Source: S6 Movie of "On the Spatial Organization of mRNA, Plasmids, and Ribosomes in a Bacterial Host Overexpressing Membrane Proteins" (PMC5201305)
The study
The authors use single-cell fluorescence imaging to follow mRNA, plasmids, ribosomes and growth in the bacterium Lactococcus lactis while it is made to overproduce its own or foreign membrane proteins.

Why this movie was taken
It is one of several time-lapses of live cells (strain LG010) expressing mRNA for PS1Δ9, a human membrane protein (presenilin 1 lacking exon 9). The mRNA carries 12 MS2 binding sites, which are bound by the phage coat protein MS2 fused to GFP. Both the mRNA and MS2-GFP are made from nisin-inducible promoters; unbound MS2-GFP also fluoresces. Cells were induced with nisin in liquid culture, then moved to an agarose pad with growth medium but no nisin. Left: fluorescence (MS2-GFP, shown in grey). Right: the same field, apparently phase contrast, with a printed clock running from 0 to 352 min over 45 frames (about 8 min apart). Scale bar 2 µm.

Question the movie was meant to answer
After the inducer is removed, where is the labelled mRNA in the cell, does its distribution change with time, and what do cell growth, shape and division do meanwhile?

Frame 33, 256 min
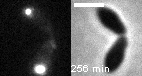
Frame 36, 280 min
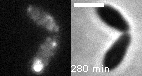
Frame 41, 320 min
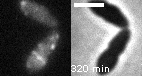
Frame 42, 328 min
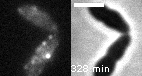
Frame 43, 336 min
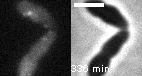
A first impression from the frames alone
Round polar clusters dissolve while total MS2-GFP is level or rising. Seen: the first daughter's compact old-pole focus is present at 256 min and is only weak spots in haze at 264 min. The second daughter's focus lasts to 280 min, shrinks at 288, is back near the pole at 296 and is gone at 304. Notes measured rising or level totals over these steps, so bleaching or dilution alone does not explain the loss. Inference: the clusters are reversible assemblies. Two readings differ in meaning: mRNA decay frees its coat protein, or the mRNA survives and the assembly is taken apart, for example by a change in energy state or by chaperones as growth recovers. From other work, protein aggregates in other bacteria can dissolve when growth resumes. The brief return at 296 min fits a reversible assembly better than simple one-way decay, though focus drift could mimic it.

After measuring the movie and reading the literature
Polar mRNA clusters scatter in growing cells
Bright clusters of labelled messenger RNA at the ends of two sister bacteria break up into small spots and haze while total fluorescence rises; the authors already describe the break-up for this movie, but I did not find the rise or the brief reappearance of spots in what I read.

When Lactococcus cells are forced to make a human membrane protein, its messenger RNA piles up at the cell ends. Here one mother cell gives two daughters, each with a compact cluster at its old pole. The first reader saw both clusters dissolve without loss of total fluorescence and read this as a reversible assembly. What would decide it, an mRNA-specific probe, photobleaching, z-stacks or energy and chaperone tests, is not in these movies.

The observation holds in 2 of 2 daughters. One focus breaks up between 256 and 264 min, the other between about 280 and 304 min; the brightest-pixel share falls while the body brightens. Phase edges stay sharp, and the same measure flags the really defocused frame 4. The focus is clipped, which would make spreading signal look larger, but after a rough correction the totals still rise about 1.55-fold in both cells. Bleaching and dilution alone cannot explain the loss here.

Clusters also disperse in 2 of 2 cells of S7, so in 4 of 4 regrowing cells, and in 0 of 2 arrested cells of S5, where foci only fade. Several results go against a simple story. The S7 total does not clearly rise. The S6 total was already climbing while foci were intact. Cell area was increasing before dispersal in both movies. So the safe statement is dispersal in growing cells, with rising signal in S6 only.

The interpretation is partly supported. Many small spots appear, most clearly in the bottom daughter at 288 min, before an even haze; this favours release before decay, but the order is inferred. The return at 296 min is a real spot, yet similar spots flash elsewhere in both daughters and in one S7 cell. Moving particles, transcription from residual nisin or small depth movements explain these equally well. The added fluorescence may be new or maturing MS2-GFP, which the supplement reports after rifampicin. DnaK-GFP hardly ever sits at these clusters.

The source paper reports the main event, citing this movie: spots fall apart into smaller foci and vanish as cells expand, timed in Fig 2B, drawn in Fig 2D and discussed as sudden release. Its supplement shows even MS2-GFP without target mRNA. Per-cell totals and the flicker were not found there. They are small additions from one clipped, single-plane lineage, and reversible mRNA-holding bodies are reviewed elsewhere. Low interest.

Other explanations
(a) mRNA decays inside the cluster and frees the coat protein: about 20%. For: even haze at the end; cluster half-life 16 min; the top daughter goes largely to haze in one 8-min step. Against: many compact spots during and after break-up, clearest in 1 of 2 daughters (bottom, 288 min). Both processes can occur.

(b) Reversible condensate or aggregate taken apart by energy recovery or chaperones: about 10% as the specific cause; a mechanism compatible with the main explanation. For: occurs only in growing cells. Against: DnaK-GFP hardly ever sits at polar mRNA clusters; growth precedes dissolution in both movies. The 296-min return does not prove reversibility.

(c) Focus drift: under 3% for the loss (steady phase sharpness, control frame detected); about 20% for the 288-296 min flicker.

(d) Clipping or scaling makes the whole S6 rise: about 15%. Correction leaves about 1.55-fold, but gamma is unknown and S7 gives no clear rise.

(e) Bleaching or dilution as main cause of loss in S6: contradicted by the rising signal in 2 of 2 daughters; in S7 both clearly act later (total falls to 2.3k).

(f) GFP brightening from pH change or dequenching: possible, untested.

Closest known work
PMC5201305 (source, opened) is the nearest: same event, movie, sequence and release reading. Left as new: only the per-cell totals (2 cells) and the flicker (3 cells, cause unknown).
PMC13386906 (review, passages opened): aggresomes, often near poles, protect long mRNAs and disassemble on recovery with ATP and DnaK; differs in being stress bodies of native proteins and mRNAs, not one overexpressed tagged mRNA in L. lactis.
PMC5966378 (passages opened): DnaK-IpaC complexes kept at the pole by nucleoid exclusion exchange dynamically; differs in being protein, in E. coli.
PMC10848772 (abstract only): protein aggregation and lag in E. coli dormancy; no mRNA followed.
PMC13193609 (abstract only): Hfq RNA-protein condensates in starved E. coli; native components.

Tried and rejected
Free Gaussian fits of focus volume became unreliable once foci broke up (poor fits, widths at the bound); volumes after 264 min (top) and 280 min (bottom) were not used. Cell splitting failed at 328 min (one merged region), and cells leave the frame late, so later per-cell totals were not interpreted. Fluorescence-tip distance was too coarse to say whether the 296-min spot is the same body. S3 was opened as a flicker control but lasts 58 s. 'Dissolution starts with growth' was narrowed to 'dissolution in growing cells', since area was rising beforehand. 'Total rises' was narrowed to S6, since S7 did not clearly repeat it. Searches found nothing closer than the source.

